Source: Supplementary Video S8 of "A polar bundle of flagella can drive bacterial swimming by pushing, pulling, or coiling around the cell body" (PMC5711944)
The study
P. putida carries a tuft of several helical flagella at one cell pole. Earlier tracking showed straight runs, sharp reversals and two speed levels, but not what the flagella were doing. The authors label the flagella and film swimming cells at high speed to see how the filaments are arranged during runs and turning events.

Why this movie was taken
It is one of a set of example recordings of free-swimming cells close to the microscope cover slip. The strain is KT2440 FliC S267C, whose flagellin has an added cysteine so that Alexa 488 maleimide dye binds the filaments. Brightness (greyscale) reports this dye; in most cases the cell body is also slightly stained, to a degree that varies from cell to cell. It is a single-panel widefield fluorescence movie, cropped from a larger field. No treatment is given. The frame rate and scale of this movie are not stated, and no clock or scale bar is seen in the first and last frames, which are very noisy. The file has 520 frames.

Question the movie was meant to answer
Where are the flagella relative to the cell body and the swimming direction, and does their arrangement or the cell's path change during the recording?

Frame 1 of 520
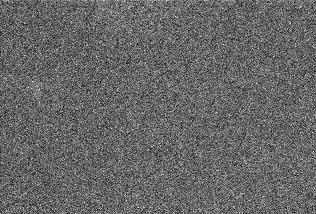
Pseudomonas putida swims with a tuft of helical flagella rooted at one pole of its rod-shaped body. Each filament is a polymer of flagellin (FliC), joined through a flexible hook to a rotary motor in the cell envelope that is driven by ion flow. When the motors turn together, the filaments can work as one bundle, and the body counter-rotates to balance the torque. In P. putida, counterclockwise rotation is reported to push the cell from behind, while clockwise rotation either pulls it from the front or wraps the filaments around the body, which is slower [PMC9765564]. A motor switch could therefore reverse the cell without turning it round, and different bundle arrangements could explain the two swimming speeds. The experiment tests this by labelling the cysteine-bearing filaments with Alexa 488, so that tuft position can be compared with the direction of travel.

At this moment no cell body or filament can be resolved, so neither swimming mode nor motor state can be read. A small, very faint patch inside the field barely exceeds the noise. A broader faint glow also touches one edge of the field; it could be a swimmer still mostly outside the field and out of focus.

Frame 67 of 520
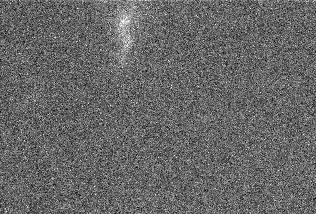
A labelled cell is now swimming into the field, and the part that enters first is a slender, wavy structure tapering toward the direction of travel. Its bends change from one moment to the next, from a hooked tip to a shallow S, while the tip keeps advancing without a visible reversal. A stiff rod-shaped body would not bend this way, so the leading part is probably a rotating bundle of Alexa 488-labelled flagellin filaments seen in projection, whose helical crests shift as the motors turn.

If the body follows behind, the flagella are pulling the cell. That is still a guess, because no distinct body outline can be separated from the brighter rear part, and some of the cell may lie outside the crop. Filaments wrapped around a wobbling body could also look wavy. Part of the apparent lengthening is simply the cell entering the field and its focus changing. The swimmer grew out of the glow at the field edge. The small faint patch has stayed where it was, so it is probably a stuck cell or debris.

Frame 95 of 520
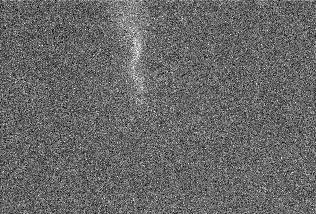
The cell keeps swimming the same way with its flagellar bundle apparently in front, so the tuft is probably pulling the body. The slender wavy part advances tip-first at a fairly steady pace, and behind it a broader, blurred glow has now come in at the edge of the field. This is probably the lightly stained cell body, out of focus, which strengthens the earlier guess of a pulling tuft. It also weakens the wrapped alternative, since no wide body is seen inside the leading waves. Splayed or defocused filaments could still produce the glow.

The bends keep changing side, and more of the helix is now visible, as expected if the motors turn the filaments together and the bundle holds as one, without visibly fraying. The sense of rotation cannot be read from these projections. The path veers only slightly, with no stop or reversal, so there is no sign of a motor switch.

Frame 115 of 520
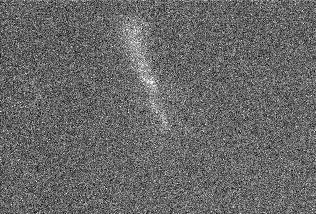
The cell is still running with its slender, wavy end in front, and its path is now curving. The tip keeps advancing at a fairly even pace while the long axis swings round with it, so the swimmer is steering gradually rather than switching its motors; no stop or reversal is seen. Near a solid surface, the counter-rotation of body and flagella is known to bend bacterial paths, so the cover slip probably contributes, though a slow body wobble could also tilt the axis.

Almost the whole cell now seems to lie inside the field, with the broad, diffuse part trailing and no second slender tuft visible behind it. This supports a pulling tuft, but the body outline is still blurred, so defocused filaments at the rear remain possible. The bundle alternates between a clear kink and a nearly straight line with a bright spot, as expected if a turning helix is caught at different phases. It does not visibly splay.

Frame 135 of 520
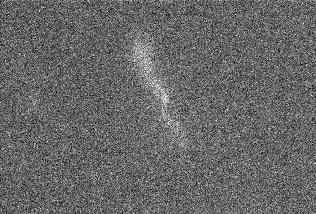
The cell keeps running with its slender, wavy end first, so its motors are probably still turning the tuft in the same sense. Both ends shift forward together by about a fifth of the cell's length, with no pause, backward step or flip. The long axis swings about 5 degrees further, so the steering seen earlier continues but is weak.

The broad rear and the slender front bend against each other and come back into line about once every ten frames, so the kinked shape returns twice. This regular rocking fits a stiff body wobbling as it counter-rotates against the bundle. The bundle's own crests change between successive frames, as a much faster rotation would make them do. The wave pattern shifts by nearly half a cycle per frame, so neither the true rate nor the direction of the waves can be read here.

The wide rear glow still follows and merges into the bundle without a clear body edge. A pulling tuft remains likely but unproven; filaments partly wrapped around an unseen body, or a defocused rear section of the bundle, could also give this shape.

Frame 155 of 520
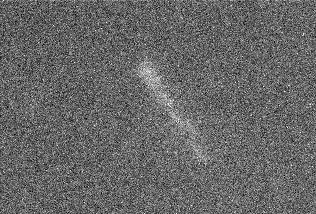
The cell is still swimming with its slender end in front, so its motors have probably kept the same rotation sense. Both ends advance at a fairly even pace, about 1% of the cell's length per frame, with no stop or backward step, and the overall length stays the same, so the bundle neither visibly folds back nor splays. The long axis swings about 9 degrees further the same way, so the gentle steering continues.

The broad rear section now looks straighter and ends in a more compact, rounded cap, as a lightly stained rod-shaped body would if it came nearer focus. This favours a pulling tuft, although the junction between body and flagella is still hidden.

That rear section keeps rocking about once every ten frames: it makes an angle of up to about 20 degrees with the front part, lines up with it or passes slightly beyond, then repeats. The body is probably wobbling as it counter-rotates against the helical bundle, and the steady rhythm suggests an even motor torque. Wrapped filaments could still lie within the rear glow.

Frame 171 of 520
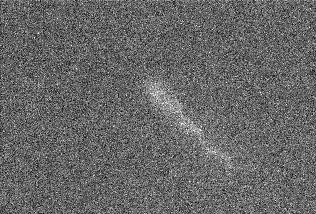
The cell keeps running slender end first, but it now steers more strongly, its long axis swinging about 10 degrees further the same way. The front sweeps toward the inside of the turn while the rear moves roughly along the body line, so the cell follows a curved path without stopping or reversing. Its length hardly changes. The motors therefore probably have not switched. A steady turn to one side fits drag from the cover slip on the counter-rotating body and flagella, although its distance from the glass is unknown.

The front filaments briefly seem broken by a dim gap partway through, then look continuous again. A turn of the helix probably dipped out of focus, since the tip beyond the gap kept advancing with the cell. The broad rear still rocks against the slender front, as a wobbling body would, so a pulling tuft remains likely. Without a sharp body edge, filaments partly wrapped around the body cannot be excluded.

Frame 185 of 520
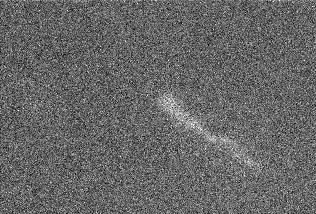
The cell is still running slender end first and keeps turning the same way, its long axis swinging roughly another 8 to 9 degrees with no pause or backward step. Its tip covers more ground than its rear while its length stays about the same, so the body probably follows a bundle that is heading into the turn. The motors have therefore probably kept one rotation sense.

The slender front now often points to the inside of the turn relative to the broad rear, rather than rocking evenly about it. A bundle held slightly off the body axis, possibly through the flexible hooks, could help steer the cell along with drag from the cover slip, but a few projected views cannot prove this.

The front filaments lose and regain continuity once more, which supports helical turns dipping out of focus over breakage. The rear keeps a rounded end that narrows into the front, fitting a trailing body pulled by its tuft, although partial wrapping remains possible.

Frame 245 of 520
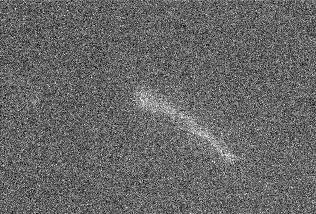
The motors pause and the cell then reverses: it now swims blunt end first, with the slender tuft trailing, so the flagella are pushing the body. Forward progress drops sharply at about frame 185 and is close to zero by frame 195. The body's regular wobble stops with it, and the helix, until now blurred by its spin, becomes clear as about two waves in a single strand. At first its crests creep toward the body, at roughly a turn in 15 to 30 frames, the direction expected for a helix still pulling. After about frame 207 they hardly move. The bundle has thus slowed and then almost stopped before the switch.

During the pause the body is seen as a short, thick, straight rod, with the tuft leaving one end and no helical crests along the rod, so extensive wrapping is excluded at this stage. The tuft swings up to about 35 degrees off the body axis, hinging at that end, probably because unloaded hooks yield. It does not visibly fray into separate filaments.

At about frame 224 the crests blur again, the broad end backs away and the tuft falls into line within about ten frames. The cell has not flipped end over end, so a motor switch from pull to push is the likely cause; in P. putida these thrusts are reported to come from clockwise and counterclockwise rotation [PMC9765564]. The reversal is nearly a backtrack: the new path lies only about 10 to 15 degrees from exact reversal.

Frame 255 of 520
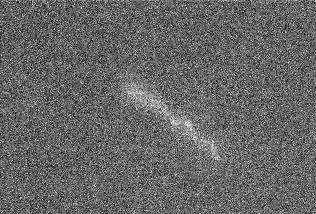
The cell keeps swimming blunt end first with its slender tuft trailing, so the motors probably hold the new rotation sense and the bundle is still pushing. Both ends move the same way by about 12% of the cell's length, with overall length nearly unchanged and no second reversal. The pace is already about that of the earlier pulling run, a little over 1% of the cell's length per frame. Pulling and pushing thus drive this cell about equally well, and the bundle reached full thrust soon after the switch.

The body tilts against the tuft, making a kink at their junction, then comes back close to line. The wobble has resumed at about ten frames per cycle, as before the pause, but swings more widely. This fits a stiff body counter-rotating on flexible hooks. The trailing waves change shape but stay in one slender strand, so the tuft does not visibly splay under pushing thrust. The axis ends only a few degrees from where it began, so most of the reorientation came with the reversal itself.

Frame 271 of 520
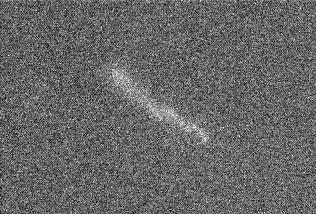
The cell is now in a sustained backward run: its blunt body leads and the slender tuft follows, so the bundle is probably still pushing with its motors in the reversed sense. Both ends advance by about a fifth of the cell's total length, with no stall or second reversal. This supports a steady pushing bundle after the switch.

The body tilts one way relative to the tuft, lines up or tilts slightly the other way, then returns to the first tilt, again about once every ten frames. The recurring kink fits a stiff body wobbling as it counter-rotates, with the hooks taking up the angle, and its even rhythm suggests steady torque. The tuft changes wave shape much faster but stays one strand, so it probably remains bundled.

The overall axis barely turns, unlike during the forward run, and averaged over the wobble the cell travels within a few degrees of it.

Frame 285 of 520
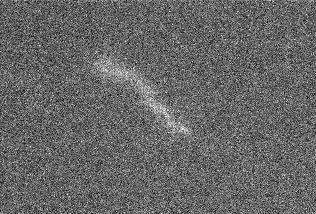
The cell continues its backward run with the blunt body leading and the tuft behind, so the motors are probably still turning the bundle in the pushing sense. Both ends advance by roughly 15% of the cell's length, with no stall or reversal, and the end-to-end axis hardly turns.

The body keeps wobbling against the tuft with the same ten-frame rhythm. It swings from a modest kink through nearly straight shapes to a stronger bend the opposite way, some 20 to 30 degrees, with the front part tilted away from the tuft. That last bend is the far point of a regular cycle, so it is not a sign of a turn. The bend lies closer to the blunt end than the first, so part of it may be a crest of the rotating helix, and not every kink marks the body–tuft junction. The tuft leans slightly against each swing of the body, as expected if the two counter-rotate about a common path. It remains one slender strand, with no visible splaying.

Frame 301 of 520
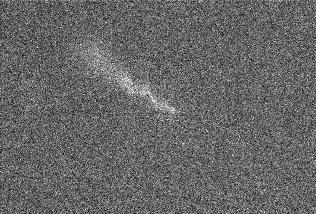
The cell keeps running backward with its blunt body ahead of the tuft, so the motors are probably still turning the bundle in the pushing sense. The trailing tip advances by about a fifth of the cell's length, with no stall or reversal, and the overall axis stays within a few degrees.

The cell straightens from the last strong bend, a bend of the same sense returns ten frames later, and it straightens again, as the regular body wobble predicts. Averaged over that wobble, the cell travels close to its own axis, with no clear sideways slip.

Over the interval the leading body becomes broader and fainter, while the tuft keeps its width and shows a sharper, short zigzag in one strand. The same body was sharp just after the reversal, so weak staining is not the reason. The body has probably left the focal plane first while the tuft still lies near it, as in a cell swimming at a slant. Whether it is heading toward or away from the cover slip cannot be told.

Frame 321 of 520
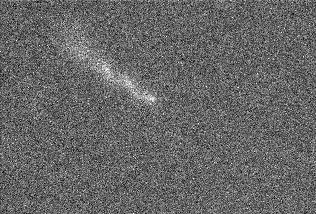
The cell continues its backward run, with the bundle probably still pushing: the blunt body leads, and the trailing tuft tip advances by about a fifth of the cell's length without a stall or reversal. The overall axis turns only a few degrees, and averaged over the wobble the path stays close to it.

The cell goes through a recurring sequence, from kinked to smoother and back, twice in these twenty frames. The ten-frame beat is that of the body's wobble, and the tuft's tip swings from side to side with it, so the repeat reflects body and tuft counter-rocking. Faster changes in the tuft's waves lie on top of this, as a rapidly turning helix would give. The filaments stay in one strand, so the sharp zigzag was probably a passing phase.

The leading body stays broad and faint throughout, so it is probably held out of the focal plane rather than wobbling through it briefly. Its junction with the filaments is hidden again here, and partial wrapping cannot be excluded from these frames alone. However, the cell's total length has not shortened, as it should if the tuft had folded back around the body.

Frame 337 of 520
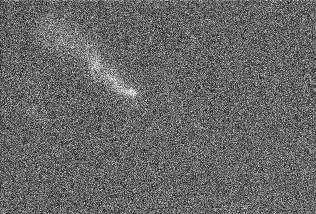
The cell keeps running backward with its tuft trailing, so the motors are probably still turning the bundle in the pushing sense. The tuft tip advances by about a sixth of the cell's length with no reversal. It barely moves forward mid-interval while swinging sideways, then advances again. That pause is probably the tuft end sweeping round rather than lost thrust.

The bend between the broad front and slender tuft swings one way, passes through a nearly straight shape, opens the other way as the tip hooks sharply, then largely straightens. Such back-and-forth bending fits a stiff body wobbling on flexible hooks, combined with turning helical crests. The swings look wider here, but blur of the body makes their size uncertain. The filaments stay in one strand.

The overall axis ends almost where it began, while the path runs roughly 10 degrees off it. The leading body remains diffuse and probably out of focus, so a weave of the path, tilt in depth or surface drag could all contribute.

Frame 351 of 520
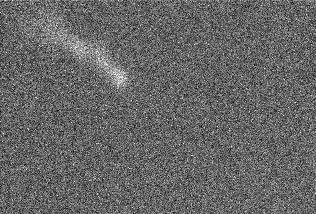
The cell is still swimming backward with its blunt body in front, so the bundle is probably still pushing with no second motor switch. The trailing tip ends about 15% of a cell length further on. It first swings aside and later dips back slightly, but these moves come with its change of curl, so they look like the helical end sweeping round rather than lost or reversed thrust.

The tuft goes from a tip hooked to one side, lost and regained once, to a smooth bow curving the other way. The filaments stay in one strand, consistent with a turning helix on a wobbling body. The overall axis fluctuates by several degrees, too little to call a turn.

The tuft's end now looks thicker and less sharp than at the start, while the body is still diffuse. The whole swimmer may be leaving the focal plane, although slight loosening of the filaments would look similar.

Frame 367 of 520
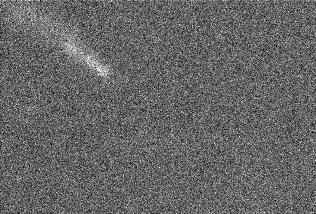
The cell continues its backward run, with the bundle probably still pushing: the tuft trails and its tip ends roughly 15% of a cell length further on. The tip barely moves at first and then advances, but this unevenness again comes with changes in curl, so there is no evidence of a stall or second motor switch.

The tuft passes from a bowed shape through a kink and a downturned tip to a compact bright end, and finishes as a nearly straight, narrow strand. This fits a coherent helix turning through successive phases. Its sharper outline at the end weakens the earlier suggestions of lasting loosening or of the whole swimmer leaving focus; the thick end was probably a passing phase or a brief change in depth.

The leading body remains broad and faint, and it is now reaching the edge of the field. It is probably still out of focus, so its junction with the filaments cannot be checked for wrapping.

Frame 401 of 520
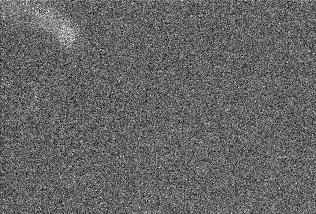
The cell is carrying its tuft out of the field on the same backward run, so the bundle is probably still pushing and the motors have not visibly switched again. The trailing tip first swings aside for a few frames with little forward progress, then advances fairly steadily, by about a third of the cell's length in all and without a lasting backward step. Its net path stays close to the filament axis, so there is no sign of a turn.

The tuft's end alternates between a narrow, bright strand and a broad, dimmer one, and finishes broad with its tip bent to one side. It widens and swings with the same ten-frame rhythm as the body's earlier wobble. The counter-rotating cell is therefore probably still rocking the tuft's end through different depths and orientations. Such a regular return of the narrow form does not fit filaments progressively splaying. Brief loosening cannot be excluded at this blur.

Most or all of the leading body now lies beyond the field, so its wobble and any wrapping at the junction can no longer be judged.

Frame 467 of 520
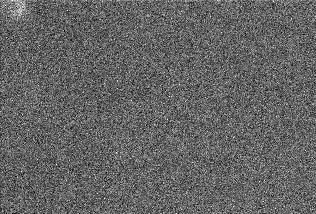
The cell has almost left the field on its backward run, with only the end of its trailing tuft still inside, so the bundle is probably still pushing. The tuft tip withdraws by nearly half a cell length in uneven steps, somewhat slower on average than the earlier run, and seems to halt only over the last few frames. Some of the unevenness comes from blur changing the apparent edge, and a cell heading steeply out of the focal plane would also seem to slow. With so little of the cell in view, a real slowing or the start of another switch cannot be excluded.

The tuft end becomes broad and faint, nearly vanishes, then returns as a compact bright spot. Because it regains brightness, dye loss or lasting splaying is unlikely. The filaments probably swung or tilted out of the focal plane and back, and an end curled toward the viewer would also look compact. The loss of focus now reaches the tuft, after the body blurred earlier on the same run, as expected if a slanting cell leaves the plane body first. The body itself lies outside the field, so the tuft's arrangement around it can no longer be tested.

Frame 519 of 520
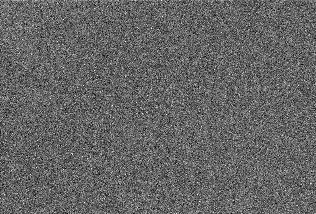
The cell does not simply carry its tuft out of the field; what remains in view is probably leaving the focal plane. The compact glow spreads to several times its width while fading, and is almost lost in the noise by the end. Spreading with dimming fits a cell or tuft moving in depth better than bleaching, which would dim it without widening it. Splaying filaments could also broaden it, but no strands are resolved.

The glow stops withdrawing along the backward path. Its centre stays nearly still for the first ten or so frames, then shifts back into the field by roughly a tenth to a sixth of a cell length as it spreads. The cell may therefore have stalled, turned or switched its motors again. However, a growing blur cut off by the field edge can mimic such a shift, so a second reversal remains a guess.

The best-supported events remain the pulling run, the pause, and the reversal to a pushing run; the final arrangement of flagella and body is unknown.

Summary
*P. putida* swims by turning a polar tuft of helical flagella. Motor torque rotates the filaments, the body counter-rotates, and the rotation sense decides whether the tuft pushes or pulls. Times are frame numbers because no frame rate is given.

One labelled cell entered over about frames 15–67, its slender, wavy end leading and a broader, lightly stained body behind. Its tuft pulled it until about frame 185, along a path that curved gradually from about frame 80 and more strongly near the end. The body rocked against the tuft once every ten frames, as a counter-rotating body would.

The motors then paused, from about frame 185 to 224. The cell stood still, the rocking stopped, and the helix became visible as one strand of about two waves. Its crests first crept toward the body and then almost stopped, while the tuft swung up to 35 degrees off the body axis. At about frame 224 the cell backed away without flipping end over end, so a motor switch probably reversed the thrust.

From then on the blunt end led and the tuft trailed, pushing. Speed was about the same as before, roughly 1% of the cell's length per frame, and the ten-frame rocking returned with a wider swing. This run stayed nearly straight until the cell was leaving the field (frames 401–467). The body lost focus first, from about frame 285, and the tuft later. The remaining glow spread and faded by frame 519, so the ending is unknown.

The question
The movie answers it for most of the recording. The flagella lie ahead of the body first and behind it later, at the same pole: a curving pulling run (to 185), a pause (185–224), then a nearly straight pushing run (224 to about 467). The bundle stays a single helix and does not visibly fray during the pause, whereas another recording in this study shows a stopped bundle coming apart.

The body appears as a separate rod during the pause, so wrapping is excluded then. In the runs the junction is blurred, but the cell's length stays constant, which argues against a wrapped tuft. In other work wrapped swimming is slower [PMC9765564], and the equal speeds fit pull and push. Rotation sense is not seen directly, because the bundle turns too fast for the frame rate; it is inferred from the direction of travel. A late second reversal (frames 467–519) remains unresolved.

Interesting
1. The pulling run curves to the cell's left (to frame 185), whereas the pushing run hardly turns (240–345). Other recordings of this study show near-surface pullers curving left and pushers curving right. The missing right turn may mean that this cell was leaving the surface, which would fit its body going out of focus. The difference is clear, but its cause is a guess. Many cells could be tracked in three dimensions, near to and far from glass.

2. The tuft swings off axis during the pause, yet the cell leaves within about 10 to 15 degrees of its old path (frames 185–255). Flexible hooks may let the tuft sag when torque is lost and realign it when thrust returns. The swing is clear, but the hook's role is a guess; in a model of such cells, the timing and length of pauses set the new direction [PMC9021275]. Pause length and turning angle could be compared in strains with stiffer or shorter hooks.

3. The body wobble is about twice as wide in pushing as in pulling, at the same rhythm (frames 115–185 and 230–345). A pulling bundle may hold the body in line by dragging it, while a pushing bundle lets it tilt. Confidence is moderate, because later body blur inflates the angles, although the wider swing is already present while the body is sharp. Dual-label imaging of body and filaments could measure wobble in both modes.

